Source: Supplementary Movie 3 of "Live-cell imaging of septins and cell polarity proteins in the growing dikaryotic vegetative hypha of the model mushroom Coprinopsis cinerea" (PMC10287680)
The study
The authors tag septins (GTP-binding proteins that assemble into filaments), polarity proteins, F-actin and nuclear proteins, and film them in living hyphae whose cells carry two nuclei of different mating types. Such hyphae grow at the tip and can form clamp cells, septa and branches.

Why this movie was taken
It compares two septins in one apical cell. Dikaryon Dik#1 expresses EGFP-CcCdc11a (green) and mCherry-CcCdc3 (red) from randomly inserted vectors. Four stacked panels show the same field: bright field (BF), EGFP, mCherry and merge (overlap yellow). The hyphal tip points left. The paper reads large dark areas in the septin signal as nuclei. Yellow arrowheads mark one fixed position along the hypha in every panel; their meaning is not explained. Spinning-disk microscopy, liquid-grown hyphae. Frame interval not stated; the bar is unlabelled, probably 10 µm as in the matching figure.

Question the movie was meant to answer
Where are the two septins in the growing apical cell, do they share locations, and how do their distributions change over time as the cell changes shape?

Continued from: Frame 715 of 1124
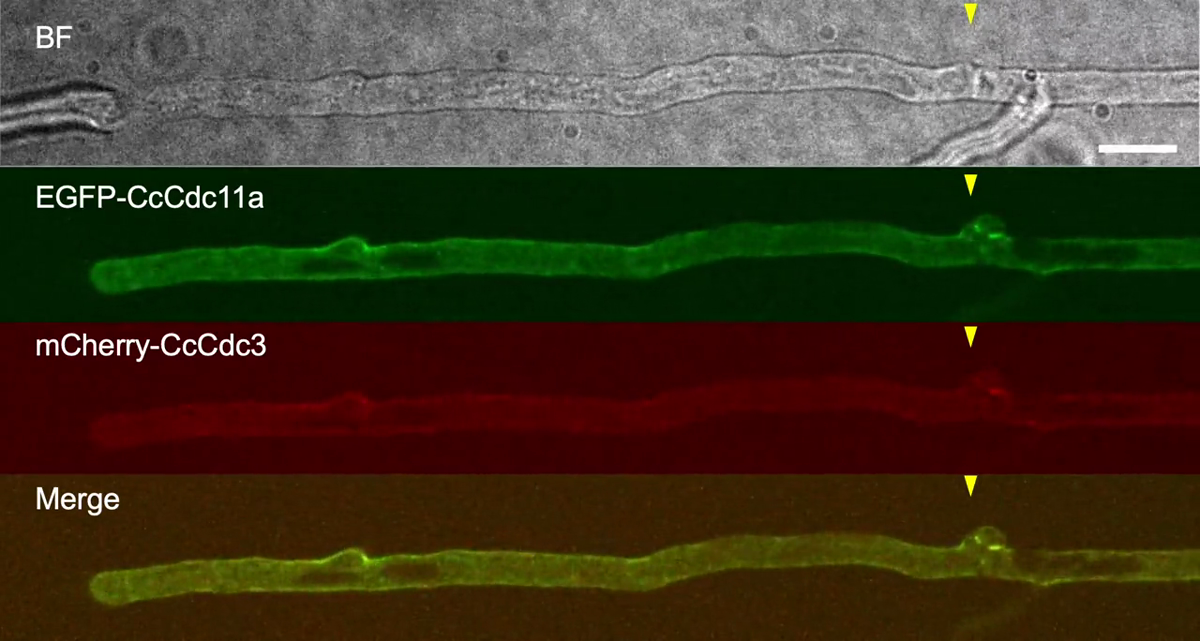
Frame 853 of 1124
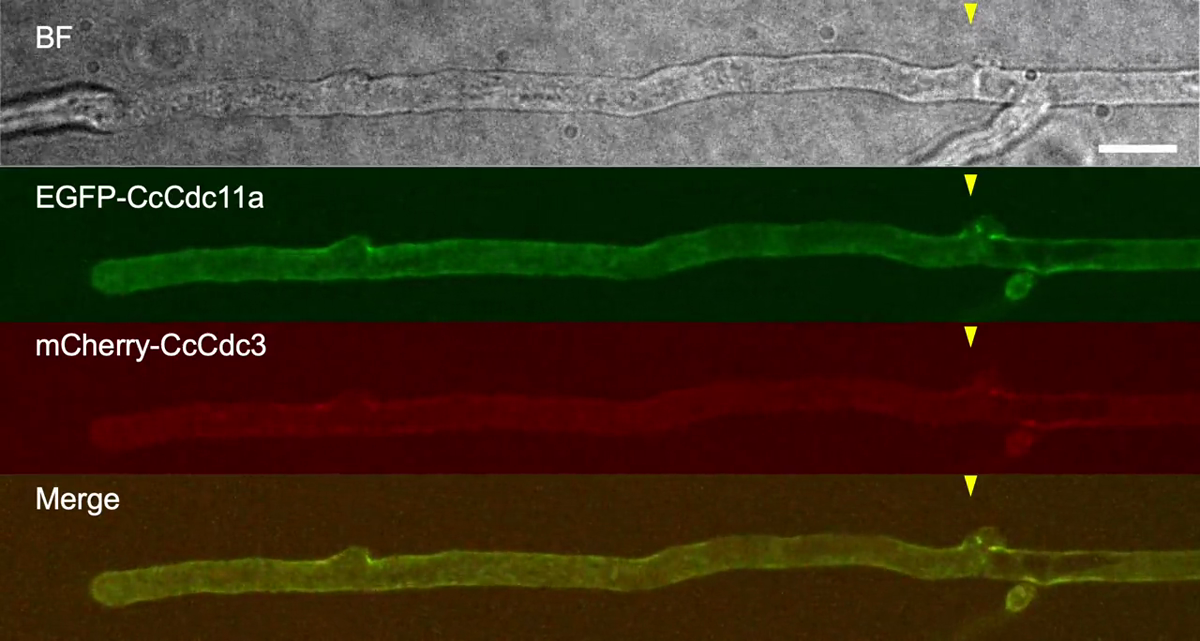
The second clamp site pauses as a low bulge, and its two septin-poor nuclear areas fade from view, first the tipward one and then the rear one, until septin signal briefly fills the tube beneath it. Mitotic entry is possible, but the fading is gradual: both areas had been growing shallower for tens of minutes, whereas at the first clamp a sharp area vanished in about 2 minutes. No compact daughters run out, no septal band forms, and a faint area soon shows again behind the bulge. The nuclei have more probably moved out of the focal plane. The bulge grows little but steepens on its rear side, where CcCdc11a, and more weakly CcCdc3, stays concentrated in the concave corner at its base. In other fungi septins favour curved membrane, so they may be holding this corner.

On the rear cell's branch, opposite the old clamp, both septins appear first as a small filled patch and then as the outline of an oval about 4 µm long. A rounded bulge shows there in bright field, so it is probably a side outgrowth or clamp growing into focus. In the rear cell a clear body with a sharp edge, probably a vacuole, now sits against the cross-wall, and the septin-poor area reaches closer to it. Septin around the old clamp fades slowly.

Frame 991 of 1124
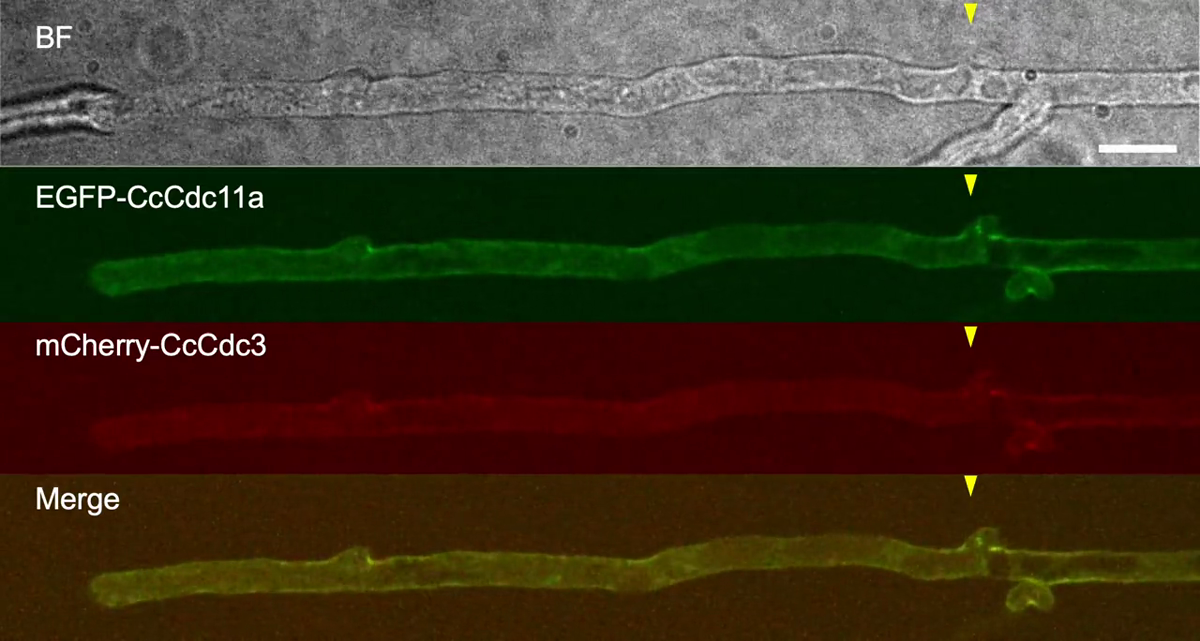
The second clamp site has stalled. Its bulge does not measurably grow, hook or form a septal band, although the first clamp went from cone to hook in about a quarter of this interval. A diffuse septin-poor area just behind the bulge deepens, persists, then becomes patchy. It is probably a nucleus coming back into focus, which agrees with no division having taken place, although a re-forming nucleus cannot be excluded. CcCdc11a still holds the bulge's rear corner and CcCdc3 becomes clearer there, so septins can persist at a curved site without rapid outgrowth. Light stress could explain the stall.

The outgrowth on the rear cell's branch remains active. Its septin-lined oval first lengthens, then bends and folds into a notched, two-lobed arch about 6 µm across. Both septins follow the curve and gather into a bright patch in the cleft, at the inner side of the bend, just as they did in the first clamp's hook. The arch also curls back toward the branch base. It is therefore probably a clamp hook, though a forked outgrowth is possible; fusion is not visible.

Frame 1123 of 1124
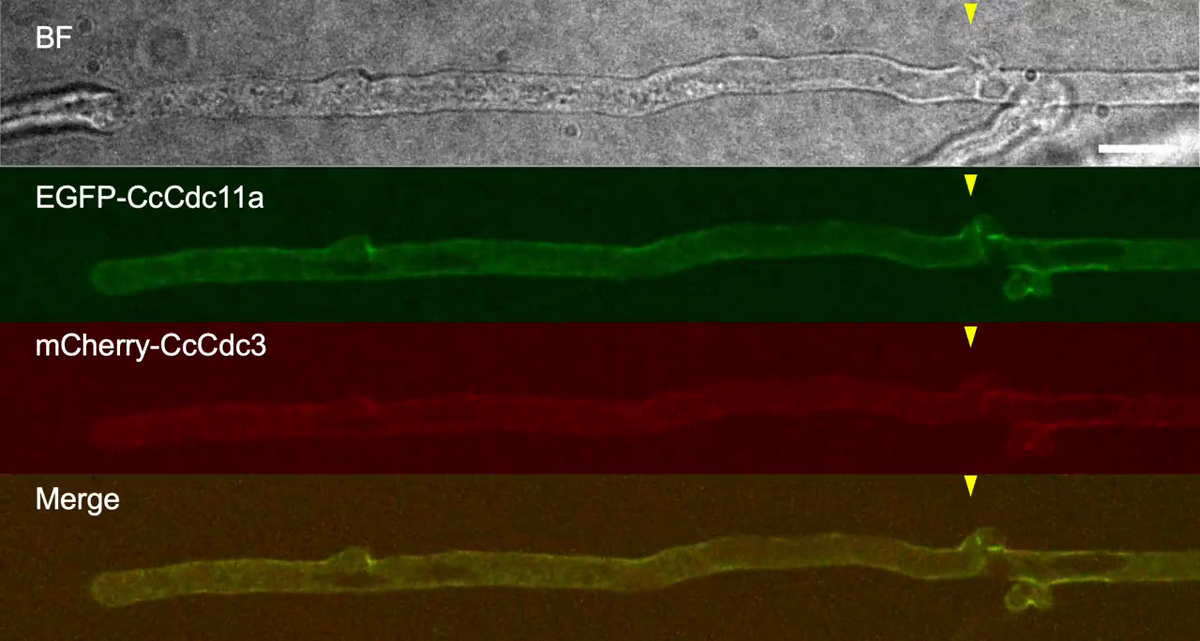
The outgrowth on the rear cell's branch keeps its hooked shape and is still being remodelled. CcCdc11a and CcCdc3 hold the bright patch in the cleft while the rest of the outline dims, the tipward lobe becomes a clearer ring around a septin-poor centre, and the two lobes look more distinctly separated at the end. In bright field a rounded refractile lobe swells rearward at the branch base, outside the focal plane. Septins may be holding the inner bend of a clamp hook or beginning a septum at its neck, but no paired bands or fusion are visible, so a forked branch remains possible.

Behind the septum the septin-poor region shows no lasting enlargement: it fluctuates between about 15 and 19 µm. Its part against the cross-wall matches the clear rounded body in bright field and is probably a vacuole. The longer part beside the branch base has no such outline, so nuclei could lie there.

In the apical cell, the second bulge remains stalled with CcCdc11a at its rear corner. Two septin-poor areas become clearer beneath and behind it, where the undivided pair would be expected, so these are probably the nuclei back in focus. CcCdc3 still follows CcCdc11a where it is detectable, but is too faint to compare finely.

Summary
The dikaryotic apical cell extends at its tip, then uses a clamp to partition its presumed nuclei between two compartments. The title card gives 20 s between acquisitions and 4 h in all, so each frame is about 13 s. In frames 31–94, CcCdc11a and CcCdc3 cap the apex, leaving a small notch, while it advances at about 1.5 µm per minute and the older tube stays fixed. A cortical septin patch beside the presumed nuclei swells into a bulge (frame 94) and hooks backward (frame 130, about 22 min). The nuclear areas vanish within minutes, and compact ones then reappear: two racing tipward, one in the clamp and one behind it, as expected after mitosis. Septins leave the hook outline for bands at the clamp neck and across the hypha (frames 184–209), which shrink inward and disappear by about frame 270. The clamp empties near frame 330, fitting fusion and nuclear release, and the rear cell branches opposite it. A second bulge forms in the apical cell by frame 715 but stalls without clear signs of division, while the branch forms a clamp-like hook (853–1123).

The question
The movie answers this largely. Both septins occupy the cytoplasm and cortex, concentrate at the tip (frame 31), and together mark the emerging clamp (94), hook outline (130), septal bands (184–257), clamp outline (301), the contact between clamp tip and rear cell (209 onward), the branch base (439) and the branch's hook (991). They therefore share locations and shift together from tip and clamp cortex to presumed septa as the cell changes shape, consistent with shared assemblies. Overlap at this resolution does not show direct binding. From about frame 160 the tip leaves the focal plane, so its later septin pattern is unknown. CcCdc3 fades, probably by bleaching, and becomes too faint to exclude late differences (715–1123), and random vector insertion may affect abundance.

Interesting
1. CcCdc11a keeps the rear corner of the second bulge, although no hook forms (frames 715–1123). Septins may recognise or retain a concave site without driving outgrowth. The persistence is clear; the meaning is uncertain, and light stress could cause the stall. Lower light doses and septin deletion, with F-actin and polarity markers, would test this.

2. The tipward nuclei move separately: the rear one catches up (301–439), then slides back about 2.5–4 µm while the front one stalls (from about frame 530 to 590). Opposing motors probably act on each nucleus. I am fairly confident of independent movement, but not of the mechanism. Nuclear markers with dynein inhibition or microtubule depolymerization would test it.

3. A septin bar forms where the clamp tip meets the rear cell as the septal bands complete (frame 209) and remains long after they vanish. It may mark or organize the fusion pore, as CDC-11 does around fusion pores in Neurospora (PMC3653863), or simply sit on the curved contact. Its place and persistence are clear; its role is not. A membrane marker and a free cytoplasmic protein in the clamp would show when the pore opens relative to the bar.

